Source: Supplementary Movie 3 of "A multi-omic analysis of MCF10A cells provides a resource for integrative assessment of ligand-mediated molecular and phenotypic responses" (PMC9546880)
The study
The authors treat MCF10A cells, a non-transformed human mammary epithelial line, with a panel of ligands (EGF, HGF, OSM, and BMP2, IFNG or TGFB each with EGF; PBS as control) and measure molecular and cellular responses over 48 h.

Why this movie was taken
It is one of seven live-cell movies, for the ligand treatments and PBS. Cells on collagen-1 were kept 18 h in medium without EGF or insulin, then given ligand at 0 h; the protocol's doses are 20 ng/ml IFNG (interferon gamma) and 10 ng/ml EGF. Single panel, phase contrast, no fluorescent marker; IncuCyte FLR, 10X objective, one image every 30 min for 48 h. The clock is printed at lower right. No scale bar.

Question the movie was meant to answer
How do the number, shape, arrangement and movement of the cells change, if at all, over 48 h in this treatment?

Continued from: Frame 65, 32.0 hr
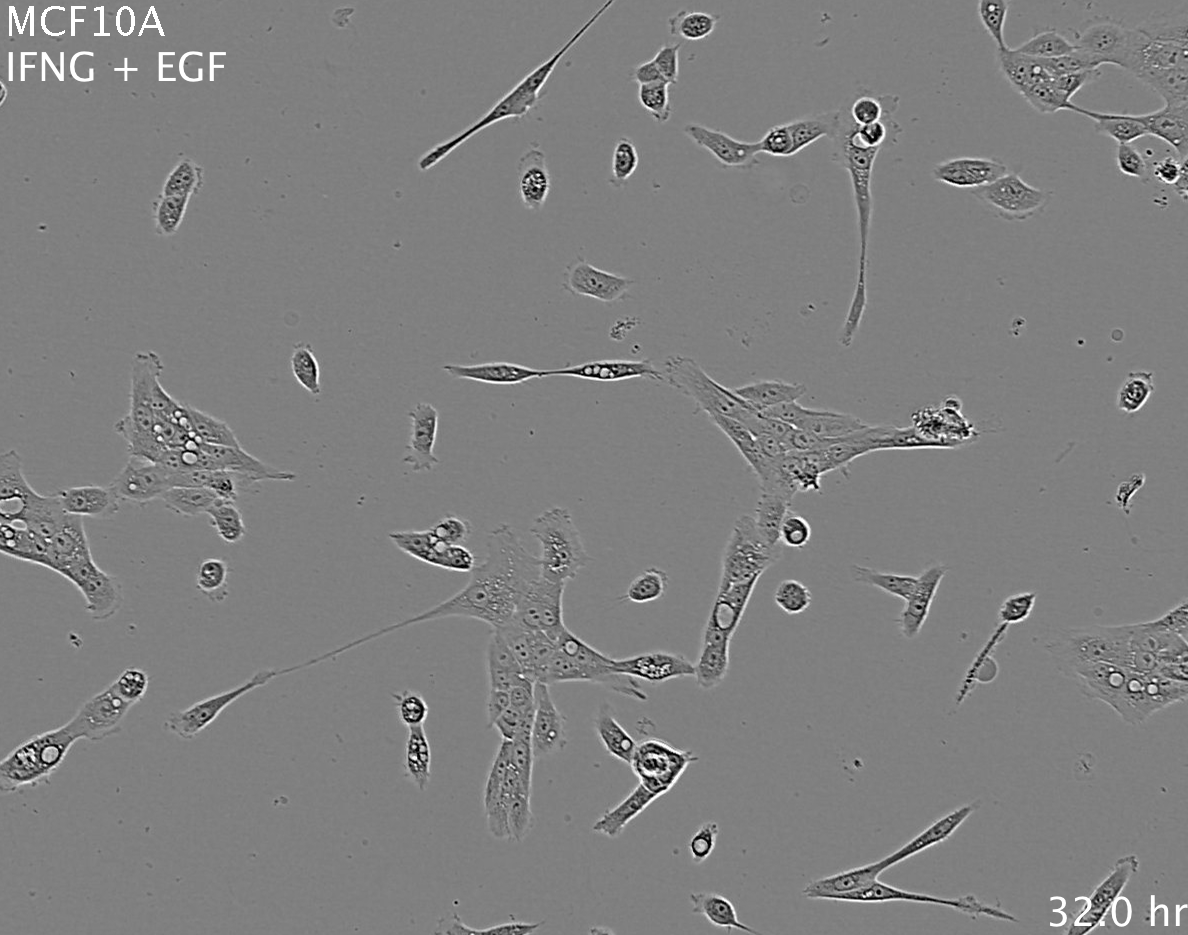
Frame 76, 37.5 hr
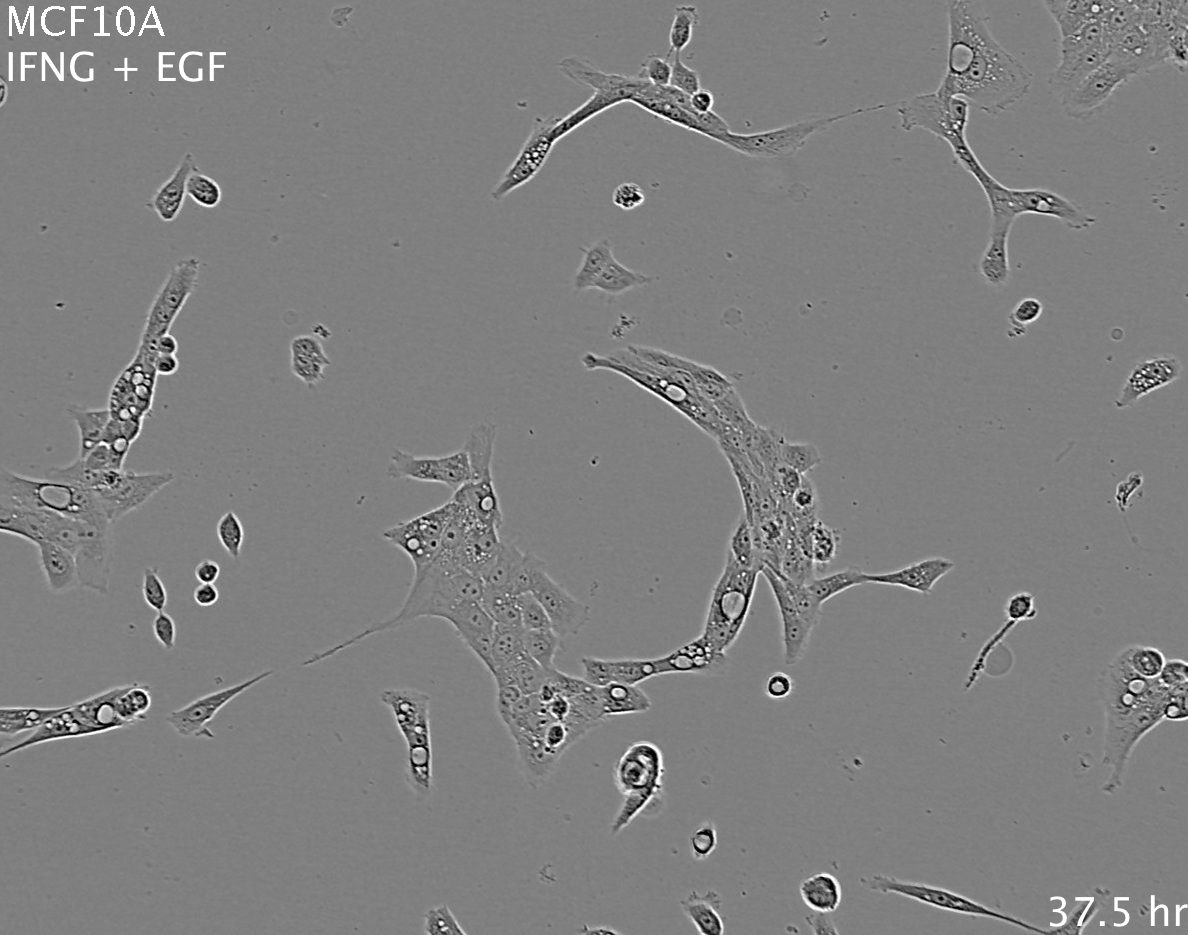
The cells turn loose networks into thick, cohesive bands, probably because shared actomyosin tension aligns cells whose junctions hold. The spindle pair is drawn into the central network by 34 h, and the arm carrying the blebbing mass retracts by 35.5 h. The strand's bridge to the lower island fails early. Its vacuolated cell leaves the island, joins the strand by 35.5 h, and by 37.5 h forms a new link, closing a long arc. Singles and chains above also assemble into an arch. The lower-left tether parts by 35.5 h, yet both ends stay where they were instead of recoiling, so by then they were probably gripping collagen more than each other.

Division continues. A single on the left is two by 34 h, but the daughters' outlines merge by 35.5 h, from tight contact or failed cytokinesis. Singles above the island and above the network each become two by 35.5 h and flatten by 36.5 h, the former's daughters joining the island. A round pair at left by 37.5 h indicates another.

Death continues too: an upper single becomes spiky and granular at 36.5 h, then shrinks, suggesting apoptosis. Dense fragments in the island's lower end may be dying or engulfed cells. Gain and loss now coexist, but IFNG's share is unproven.

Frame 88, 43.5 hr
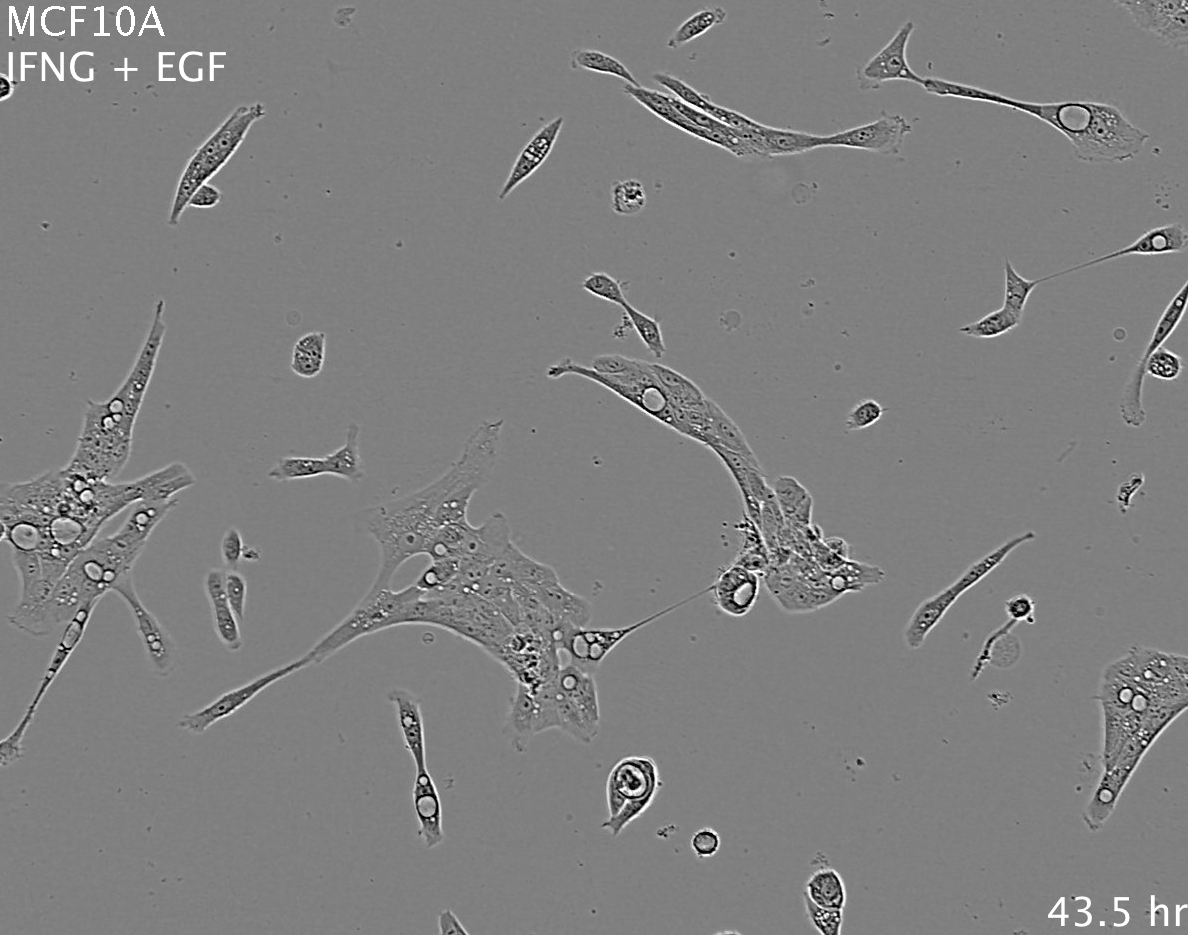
The cells keep gathering into larger sheets, with junctions holding against crawling tension at some sites and failing at others. The vacuolated lower-left group crawls into the left cluster by 41.5 h. The lower island's outlying spindle touches it at 39.5 h, slips and holds from 40.5 h, and that contact broadens by 43.5 h; the island's smooth concave edge suggests shared actomyosin tension. Where adhesion loses, the central network drops its right-hand branch by 40.5 h and compacts; its vacuolated link to the island thins to a thread. The upper arch and upper-right chain also break.

Division persists, inside sheets as well as outside. Members of the lower island round up with metaphase-like bars at 38.5 and 41.5 h and flatten back within 30 min. The single above the left-hand round pair becomes two by 38.5 h, the cell at the top of the left chain by 39.5 h and its free neighbour by 40 h.

The spiky upper single never respreads, supporting death, and the nested body persists. At 42 h the network member with the largest vacuole pulls away, leaving beaded fragments along its old contact. Large vacuoles now mark many cells, perhaps from endolysosomal or macropinocytic swelling. Neither they nor the fragmentation can be assigned to IFNG here, and the upper-right sheet's departure makes counts unreliable.

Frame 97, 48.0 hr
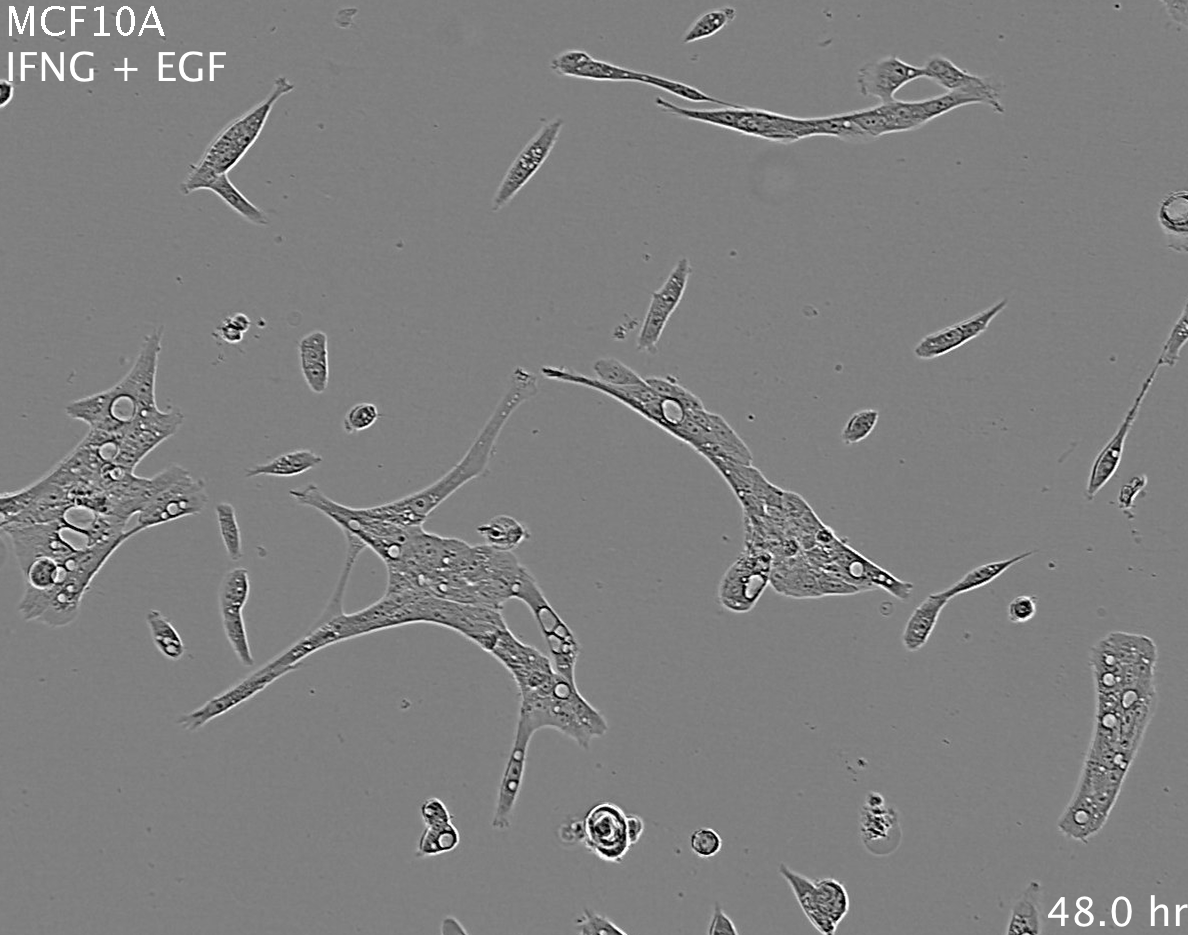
By 48 h, the cells combine sustained cohesion with turnover. The lower island's link to the central network snaps by 45 h and its vacuolated cell folds against the island's flank, while another arm stretches almost to the network's tip. The left cluster sheds two tethered cells by 46 h and compacts, and the lower-right sheet draws into a smooth-edged slab, all consistent with shared actomyosin tension.

The two-cell spindle rounds up by 46 h, and its upper member appears as two small bodies at 46.5 h, probably a late division, though fragmentation is possible.

The island's dense fragments are mostly gone by 48 h beside a gap opened at 47 h, suggesting epithelial extrusion of dying cells. The spiky upper single also vanishes, supporting death. The nested body rounds and gains bleb-like bodies, so it may be dying too.

In the left cluster, two large vacuoles are replaced by one bigger vacuole between 46.5 and 47 h. Such merging suits fluid-filled endosomal compartments better than engulfed cells.

Overall, scattering gave way to persistent clusters, with division and loss coexisting. Cells cover about a quarter of the collagen here but more than three-quarters in the EGF-alone movie, where clear vacuoles are rare, so IFNG may restrain expansion and favour vacuoles; single fields cannot prove it.

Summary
MCF10A cells on collagen begin starved, sparse and mostly compact at 0 h, with small islands held by surviving junctions. Within 6 h of receiving IFNG and EGF they protrude, elongate and crawl, as expected of EGF signalling through ERK and PI3K to Rac and actin. Until about 17 h crawling strains their contacts, so islands loosen, tethers snap and recoil, and contacts re-form. A few cells divide early, at 4, 8, 13-13.5 and 15.5 h, the first probably already past G1, and divisions then cluster around 19-26 h, a delay consistent with starved cells re-entering the cycle, although their cycle stage at 0 h is unknown. By 24-29.5 h branched networks are compacting into thicker groups. Convincing deaths appear from about 30-32 h, while division continues, including inside the sheets at 38.5 and 41.5 h. By 48 h many cells belong to cohesive sheets and bands with smooth concave edges, probably shaped by shared actomyosin tension, and singles remain between them. EGF is the likely driver of movement and division; IFNG's JAK-STAT1 response is not directly visible.

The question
The movie answers partly. Cell number rises from about 55 at 0 h to about 120 at 29.5 h by eye, then shows no clear further rise. Cell-covered area agrees: about 15% at 0 h, 29% at 24 h, 30% at 32 h and 26% at 48 h. Deaths, compaction and traffic across the edges all contribute to that plateau. In single fields of the sister movies, area keeps rising, to 78% with EGF alone and 66% with BMP2 plus EGF. IFNG may therefore limit late expansion, but in later work from related experiments counts with IFNG plus EGF were similar to EGF, while individual cells moved more (PMC12485869), so one field cannot settle it. Shape shifts from compact cells to long, polarised and broad ones by 17 h, and many cells are vacuolated by 48 h. Arrangement passes from small islands through tethered chains (17-24 h) to large cohesive groups (29.5-48 h). Cells move throughout, but speed needs tracking.

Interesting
First, large clear vacuoles become common inside clustered cells. An automatic count, which misses the largest, finds none at 0 h and 13-17 from 40 h, against five or fewer at any time checked with EGF alone and two or fewer with BMP2 plus EGF. Groups of vacuoles are replaced by single larger ones at 31-32 and 46.5-47 h, which suits swollen endolysosomes or macropinosomes better than engulfed remains. I am confident they increase and fairly confident the other EGF movies lack this, but not of IFNG as cause. Fluorescent dextran, LAMP1 staining and replicate EGF-only wells would test it.

Second, one large cell carries nested outlines from 0 h to 48 h, at times with a round body inside a vacuole, and gains bleb-like bodies at the end. It may be a long-lived cell-in-cell structure, and since it predates treatment neither ligand made it. A second nested sphere forms from a pair by 23 h and opens into three bodies at 30 h, as if the outer cell divided and freed an inner one. My confidence is moderate, since large vacuoles, stacking or a three-way division could look similar. Membrane and nuclear labels with confocal imaging would show an inner cell; ROCK inhibition should reduce entosis.

Third, scattering gives way to cohesion after about 24 h. The EGF-alone and BMP2-plus-EGF movies do the same, so IFNG is not needed for it. Stronger E-cadherin junctions, fading EGF signalling or higher density could each explain it. Varying seeding density, replenishing EGF and imaging E-cadherin with an ERK reporter would test these.

